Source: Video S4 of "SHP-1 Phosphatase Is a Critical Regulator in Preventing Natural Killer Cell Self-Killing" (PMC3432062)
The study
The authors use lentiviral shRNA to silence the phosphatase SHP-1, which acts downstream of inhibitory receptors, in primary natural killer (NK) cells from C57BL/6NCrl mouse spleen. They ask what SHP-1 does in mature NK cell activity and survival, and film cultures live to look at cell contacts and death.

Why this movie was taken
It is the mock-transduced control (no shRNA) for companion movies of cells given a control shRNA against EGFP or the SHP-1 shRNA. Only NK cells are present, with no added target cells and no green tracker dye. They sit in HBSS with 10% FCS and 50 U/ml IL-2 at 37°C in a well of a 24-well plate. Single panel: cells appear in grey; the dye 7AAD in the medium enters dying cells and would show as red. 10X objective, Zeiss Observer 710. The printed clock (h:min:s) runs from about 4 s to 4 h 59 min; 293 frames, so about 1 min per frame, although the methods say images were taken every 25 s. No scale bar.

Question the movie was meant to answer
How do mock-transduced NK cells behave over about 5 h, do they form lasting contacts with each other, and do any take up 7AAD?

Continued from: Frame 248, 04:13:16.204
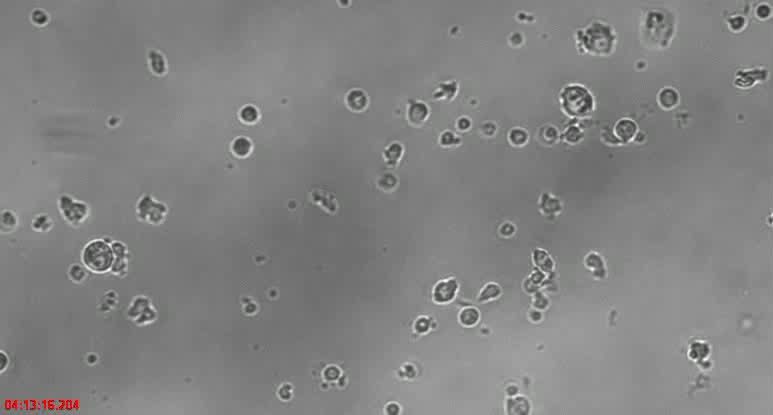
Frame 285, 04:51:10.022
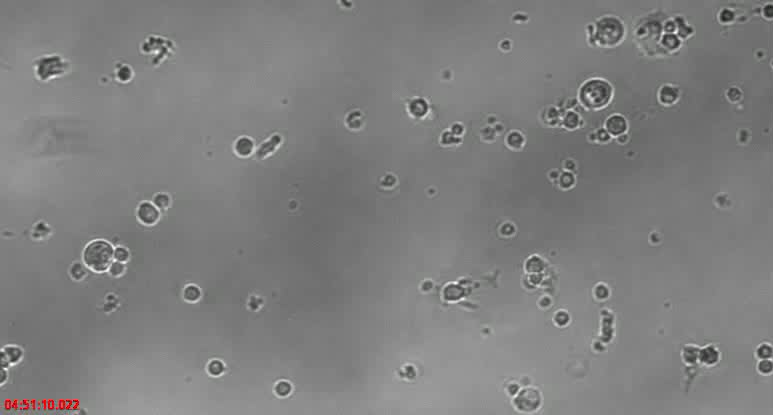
Cell death becomes more evident as the culture quietens, with outlines changing about a third less over five minutes than in the first three hours. In the upper left, a lobed cell shrinks over about 10 min into a dense ball with small satellites. About half an hour into the interval an elongated crawling cell touches these fragments, rounds up, and within two to four minutes breaks into a cluster of beads that does not recover by the end. Both sequences fit apoptosis; the second cell may have been hurt by the contact or already dying, and the movie cannot decide.

At the left-hand large granular cell, the lobed mass resolves within about six minutes into separate small round cells that stay at its side, so adhesion there is long-lasting. The mid-field large cell creeps upward and the small bodies below it move up too.

The cell below mid-field rests against its round neighbour, which disappears within one minute. The remaining cell does not enlarge, so detachment is more likely than engulfment. Branched, beaded strands then appear beside it, either processes or debris.

Several small cells gather on the flattened upper-right cell. In the lower right, a ragged cell crawls up to a long-still granular cell and presses against it, so that pair is an encounter, not a division. No 7AAD uptake is visible.

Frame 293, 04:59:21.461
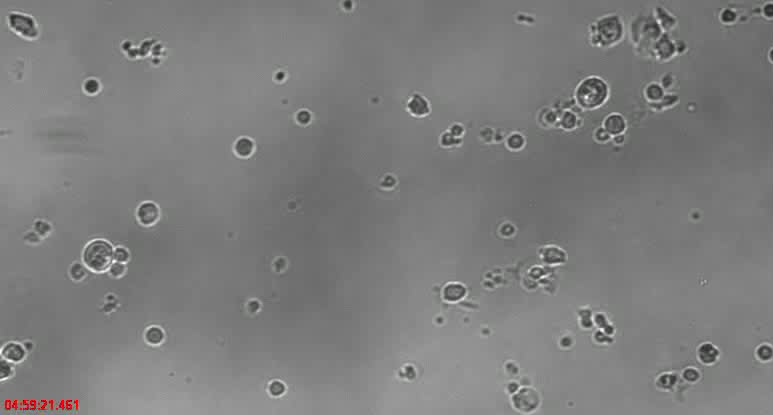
The NK culture ends quieter than it began. Over five minutes cell outlines now change little more than half as much as in the first three hours, and many cells are small, round and still. The upper-left cell that broke into beads stays fragmented beside a dense dark ball, which supports apoptosis rather than reversible blebbing.

Some cells remain alive and mobile. In the upper left, a ragged cell rounds up, then elongates and moves off. Two smooth round cells on the left lose their partners, one within a minute and the other over about three, and both stay intact. The left-hand large granular cell keeps its small round partners while another visits only briefly, so stable and transient adhesion occur on the same cell. The lower-right partner leaves the granular cell after several minutes, with both intact.

The cell below mid-field compacts to a smooth oval while beaded material stays where its branches seemed to be, so much of that material was probably separate debris.

No 7AAD signal has appeared in five hours, even on fragmented cells. In this mock control, lasting contacts are compatible with survival, but some cells do die. The dye record cannot count them, and the movie cannot show that SHP-1 limits killing.

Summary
IL-2-cultured mouse NK cells crawl and probe neighbours, joining and leaving contacts that kinases activate and, in other work, SHP-1 restrains. Here most contacts formed and dissolved within minutes. Some lasted longer: an upper-right pair held for nearly half an hour before parting between about 01:01 and 01:07. One smooth round cell divided at 00:42–00:49, and its two daughters stayed linked, latterly by a thin neck, until about 01:17, so that lasting pair was not an encounter. Two large granular cells behaved differently. One, on the left, moved little more than a diameter in five hours with changing small partners; at 01:24 it threw out a clear bleb nearly as wide as its body, blebbed violently for about 25 min and was round again by about 02:02. The other crept in bouts and carried beaded bodies at its edge for hours.

Some cells died with apoptotic form. One rounded, blebbed and shrank to a still, dark ball from 02:22. In the upper left, another condensed near 04:35, and a cell that touched its remains broke into beads by 04:45. A pale, spread cell below mid-field beaded too, but later compacted and moved, so it was alive. Motility fell: outline change over five minutes was steady from about 01:00 to 03:00 and had dropped to little more than half that by the end.

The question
The movie answers this partly. Mock-transduced NK cells were motile for the first three hours or so and then slowed. They mostly made brief contacts, but some adhesions lasted from half an hour to hours, chiefly small cells on the left-hand large cell (02:19, 04:51–04:59), although that cell's identity is unproven and its partners may have exchanged. No cell shows 7AAD from 00:00 to 04:59. That does not show that every cell lived. Early apoptosis excludes the dye, but here fragments hours old also lack it and the picture holds no dye signal at all, whereas the companion shRNA films show positive cells from their first frame. The dye channel may be absent or too weak here. Poor contrast around 00:41 and untracked cells limit counting. One control cannot show what SHP-1 does; that needs the companion movies, with deaths scored by shape as well as dye.

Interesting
1. Motility falls after about 03:00, and still, round cells and fragments become common. The slowing is clear; its cause is not. The two companion shRNA films slow as well, and earlier, so loss of SHP-1 is not needed for it. Stress, nutrient limits in HBSS or apoptosis could each contribute. Annexin V or a caspase-3/7 reporter with 7AAD and a killed-cell control, in HBSS versus full medium, would test this.

2. The left-hand large cell blebs violently and recovers. The clear dome and the shrinking body together keep about the same volume, as expected if cytoplasm flowed into a bleb. Neighbours overlap it later, so the middle of the episode is less certain. A failed division is one guess. A DNA dye and Lifeact would show whether it ended with two nuclei, and NK1.1, F4/80 and CD11c staining would identify it.

3. One elongated cell touched apoptotic remains near 04:41 and fragmented within minutes, and another blebbed soon after touching the flattened upper-right cell (02:21–02:23). I am fairly sure of the order and unsure of any cause; two cases could be chance. Granule-release and caspase reporters in neighbouring cells would separate killing from cells already dying.

